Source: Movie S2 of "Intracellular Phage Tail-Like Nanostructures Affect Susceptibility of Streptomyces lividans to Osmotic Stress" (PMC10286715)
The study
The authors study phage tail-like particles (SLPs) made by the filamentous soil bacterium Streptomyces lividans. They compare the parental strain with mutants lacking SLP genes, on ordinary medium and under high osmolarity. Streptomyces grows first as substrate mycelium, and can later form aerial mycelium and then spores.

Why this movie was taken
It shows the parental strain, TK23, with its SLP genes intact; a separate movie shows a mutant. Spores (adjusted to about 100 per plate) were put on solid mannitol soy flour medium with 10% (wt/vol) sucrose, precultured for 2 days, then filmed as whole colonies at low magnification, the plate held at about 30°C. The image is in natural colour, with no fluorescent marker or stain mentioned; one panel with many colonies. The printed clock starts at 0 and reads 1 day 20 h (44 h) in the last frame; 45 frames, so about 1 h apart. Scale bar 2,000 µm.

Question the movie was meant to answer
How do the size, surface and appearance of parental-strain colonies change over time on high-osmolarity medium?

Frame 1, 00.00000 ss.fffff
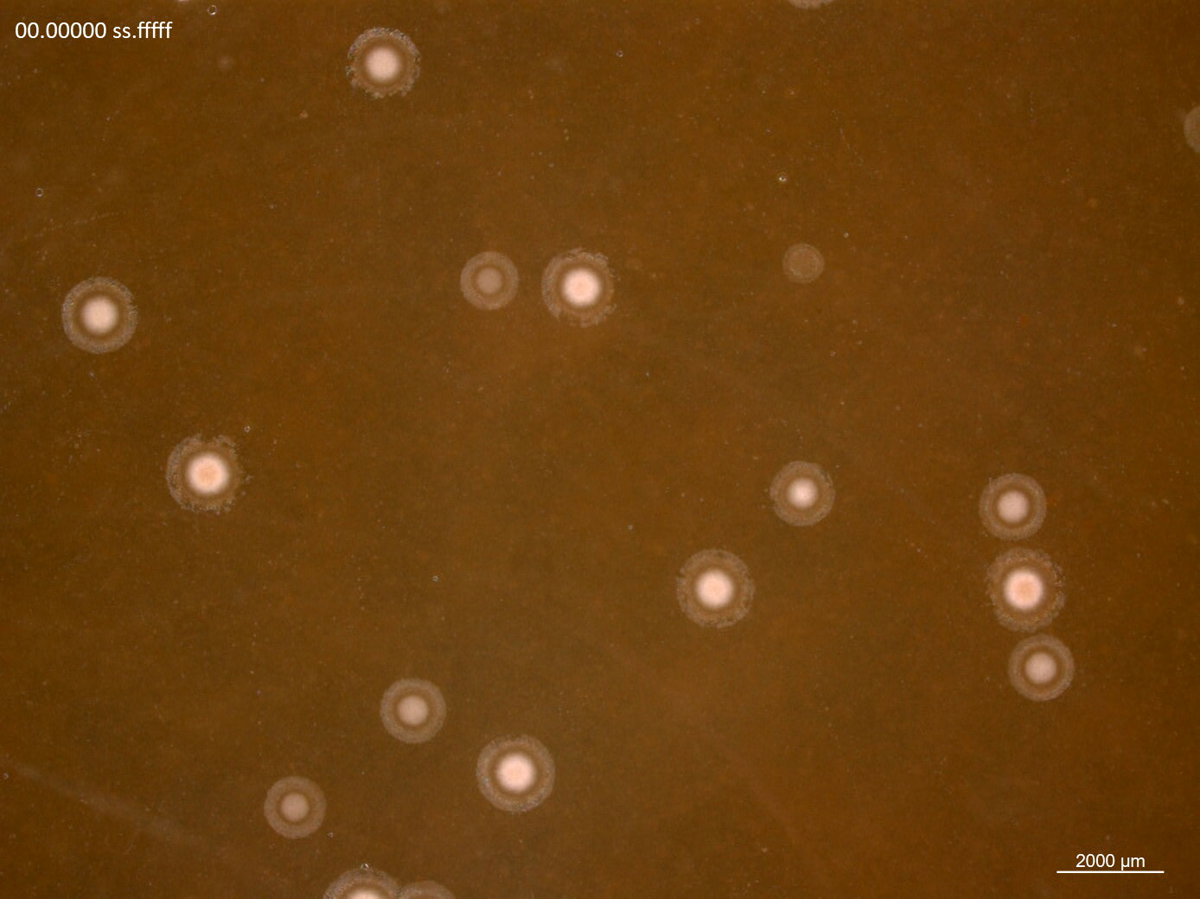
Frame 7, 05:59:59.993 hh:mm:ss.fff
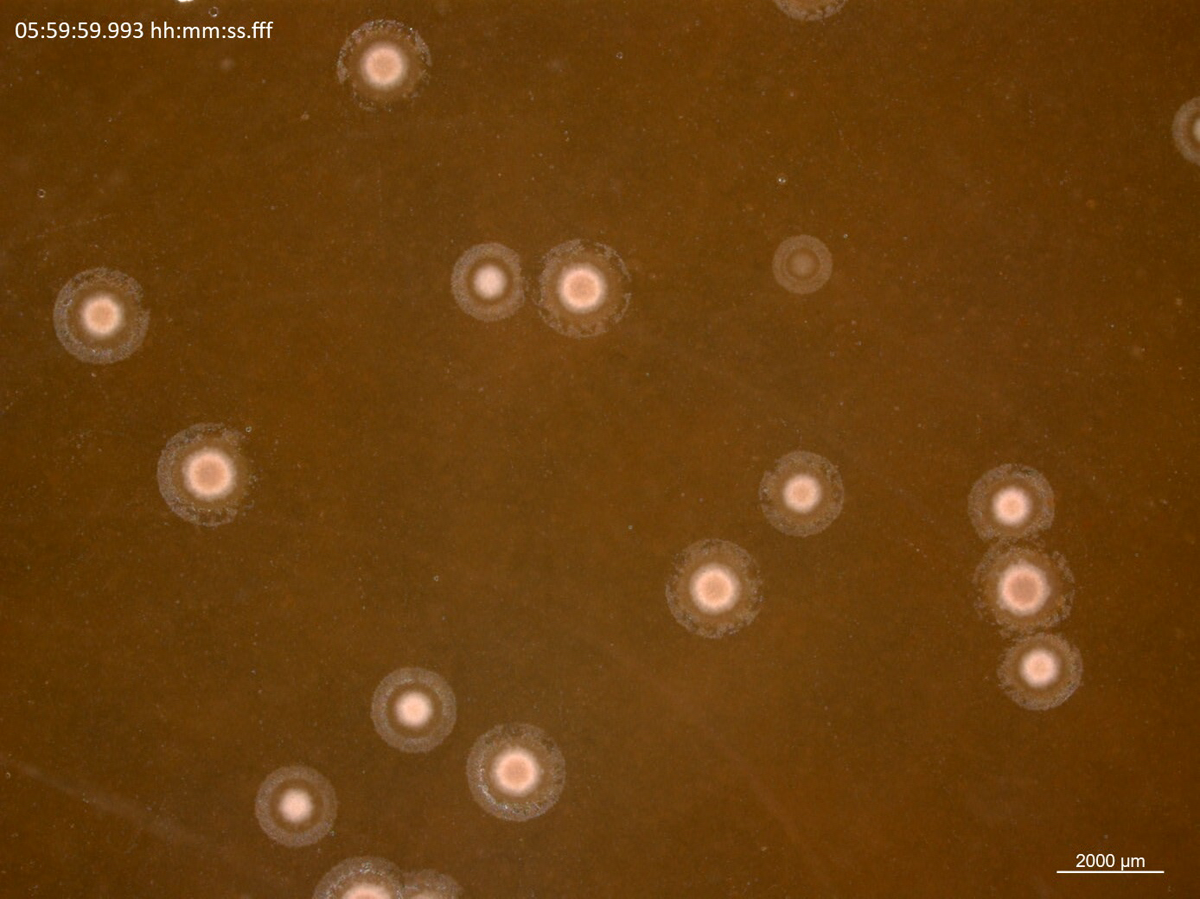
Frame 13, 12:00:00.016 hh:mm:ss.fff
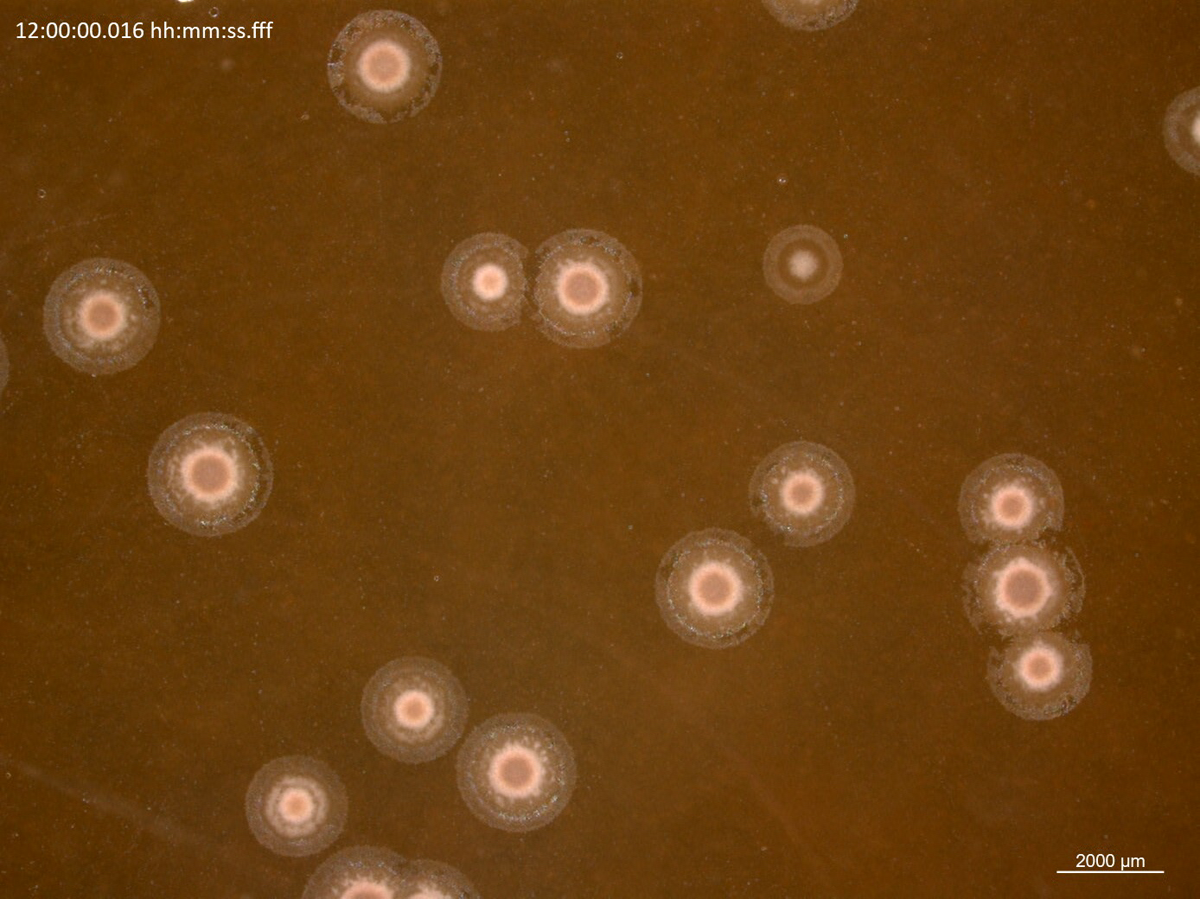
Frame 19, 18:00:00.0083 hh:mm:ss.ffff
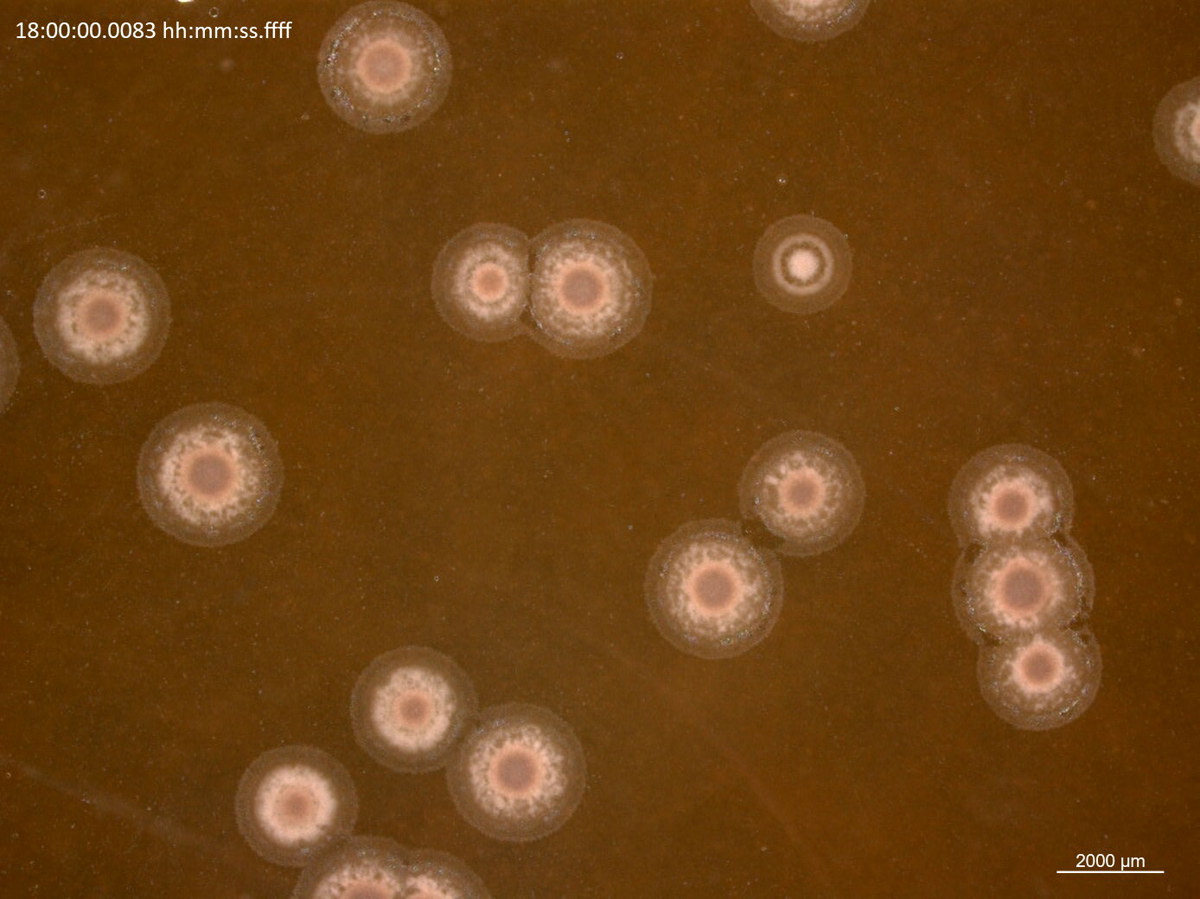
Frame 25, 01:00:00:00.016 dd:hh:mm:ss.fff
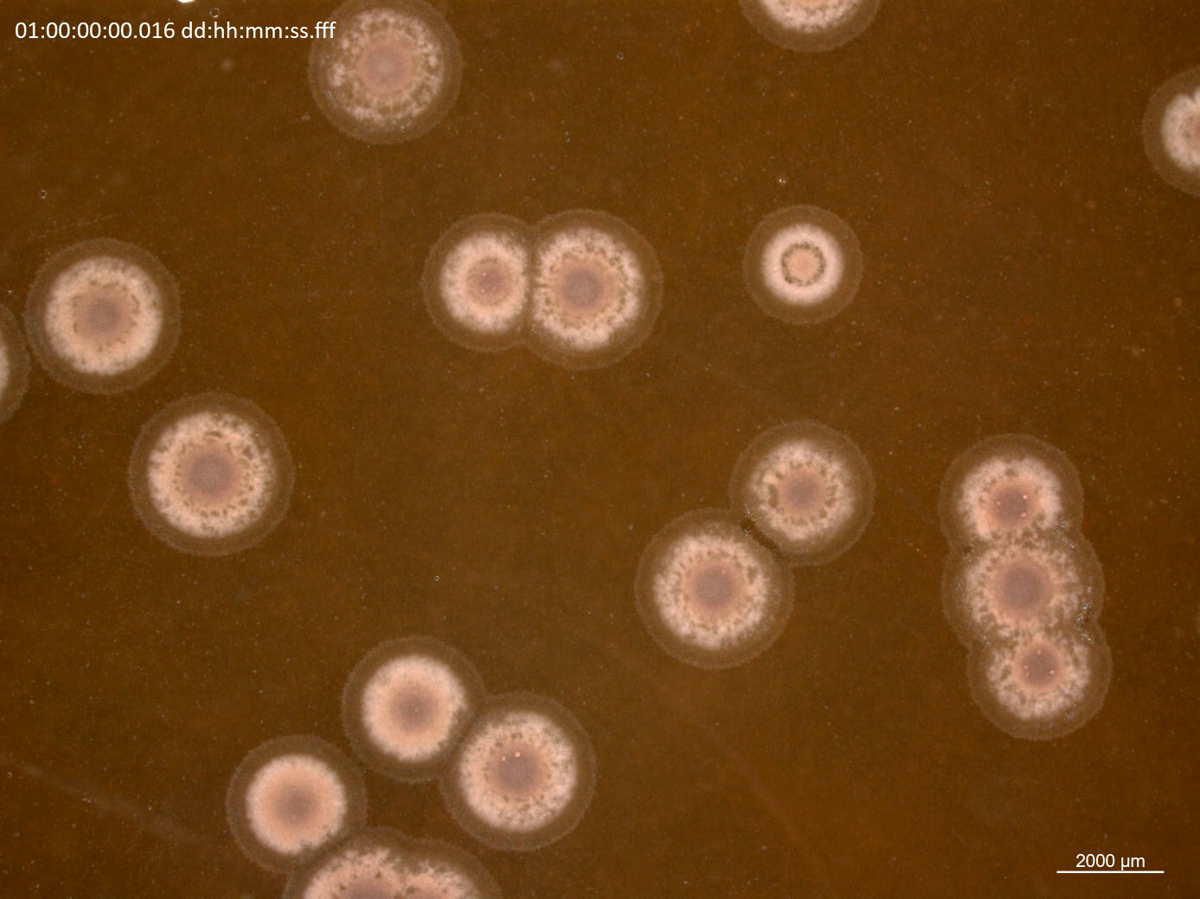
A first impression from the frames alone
Ring of delayed mat formation lies near where the rim stood when filming began. Seen: the smallest colony keeps a narrow dark ring between core and mat, about as wide as the whole colony was at 0 h (roughly 0.75-0.9 mm). Holes in several larger colonies lie close to, or slightly inside or outside, their own 0 h rims. The ring stays in place while the colony grows several-fold, and mostly closes slowly. Inference: hyphae that were young at the start of filming may carry a lasting mark of a disturbance (temperature, humidity, osmotic shift by drying), delaying aerial growth half a day later. Local early death or lysis of young substrate hyphae is an alternative; SLP-linked death cannot be judged here.

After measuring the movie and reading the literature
Dark ring usually misses the starting rim
A dark ring in some of these bacterial colonies lies where a white patch spreading from the centre meets a second white belt further out; in most colonies measured it is not where the colony edge stood when filming began.

What starts the pattern cannot be tested here: there is one filming start per strain and no stain for dead cells. What can be tested is whether the ring marks the old colony edge, and for most colonies it does not.

A Streptomyces colony spreads as a thin film and whitens later, presumably as aerial hyphae rise. The smallest parental colony does keep a dark ring close to its starting rim (0.37 against 0.40 mm), in all 18 sectors, whitening 4.3-6.1 h later than the zone outside it. The field does not drift.

Across eleven parental colonies, five have their ring or hole band within 0.06 mm of the starting rim and six are 0.12-0.19 mm away. Growth places the rim at the nine hand-read positions between six hours before and three and a half hours after filming began. Holes are not significantly more frequent at a colony's own starting rim than at another colony's (p = 0.43, 0.07 and 0.085 at 20, 24 and 28 h), although a planted band is detected. The last two values lean towards the first reader, so a weak effect survives as a possibility.

A simpler picture fits some colonies. A dark moat between white core and pale margin is detected at 0 h in nine of eleven parental and six of six mutant colonies, so banding began before the camera. In three parental colonies (A, B, F) and one ΔslpS colony, a white belt then forms outside and the strip between core and belt whitens last. In the smallest colony the dark minimum first moved outward, from 0.28 to 0.42 mm, and settled near 0.37 mm.

This picture does not cover everything. Colony K has a full ring well outside its core. Five colonies show tufts merging with gaps between them, and two have only faint rings. Five of six mutant colonies had a moat and closed it with no seam. In four colonies the tracked minimum ran outward and a new one appeared behind it. Patchy early surface correlates with delay in the one mutant ring.

The source paper reports delayed aerial growth in ΔslpS, but I found no account of this ring in its text or Fig. 2. An S. coelicolor study already describes a central aerial patch, a bald ring and a secondary aerial ring. What remains is a modest further case in S. lividans under sucrose stress, with the late-closing strip measured. One seam in a ΔslpS colony shows that SlpS is not strictly required; one plate per strain permits no comparison of frequency.

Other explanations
1. Lasting mark on hyphae young at 0 h. For: 5 of 11 within 0.06 mm; non-significant excess at own R0 at 24 and 28 h (p = 0.07, 0.085). Against: 6 of 11 are off by 0.12-0.19 mm in both directions; no common rim-passage time; A's dark minimum moved after 0 h; 5 of 6 mutant colonies filmed the same way have no ring (strain differs, so a weak control). About 0.1; a weak effect is not excluded.

2. Plate-wide change at or before filming that advances the belt, only indirectly setting the ring. For: the slow-to-fast whitening kink falls at 7-16 h in 15 of 17 colonies at threshold 60. Against: A at 18 h and K at 23 h, and times shift with threshold (K 21 to 30 h); plate age is confounded with the clock. About 0.2; compatible with the seam.

3. Local death or lysis of substrate hyphae. For: death rounds known in Streptomyces (PMC1249576). Against: holes later fill. No stain; about 0.15 as a contributor.

4. Patchy, shiny early surface seeding holes. Patches and glints are visible near the rim of larger colonies. Angular correlation of delay with early roughness is -0.11 to 0.23 in parental colonies, within about 2.3 null SD; m4 gives 0.28 against -0.01±0.05, which favours it there. About 0.1; it may bear on K.

5. Imaging artefact: no drift, colonies differ in one field. Below 0.02.

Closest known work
PMC8262882 (opened; S. coelicolor time-lapse): a central patch of aerial hyphae, a bald ring, then a secondary ring of aerial hyphae, with the central patch attributed by hypothesis to an earlier round of development. Same: core, bald ring, outer belt. What is left as new: S. lividans on 10% sucrose; the timing and position of the late-closing strip in four colonies; its poor match to the rim at filming start. I did not find the late closure in the passages read.

PMC1249576 (opened; S. antibioticus): early death round, then growth in islands and circles with gaps filled later. Same: patchy filling. Differs: inoculated lawns and viability stains, not isolated colonies.

PMC3610822, PMC4530454: seen as search results only, not opened.

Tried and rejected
Ring as fixed mark at the 0 h rim: offsets, rim-passage times, enrichment and rim permutation with a planted positive control. My earlier statements that whitening was non-monotonic in seven colonies and that the moat simply froze were too broad; a check gives five colonies at the 1 h criterion (threshold 60), and a check shows overshoot in B, F, H and J. Delay measure of a check compared with all outer radii and picked late outer edges; its pooled statistics are discarded. The a check version still picked outer peaks in B and C, so hand-read peaks are used there. Early roughness as cause: no general relation.

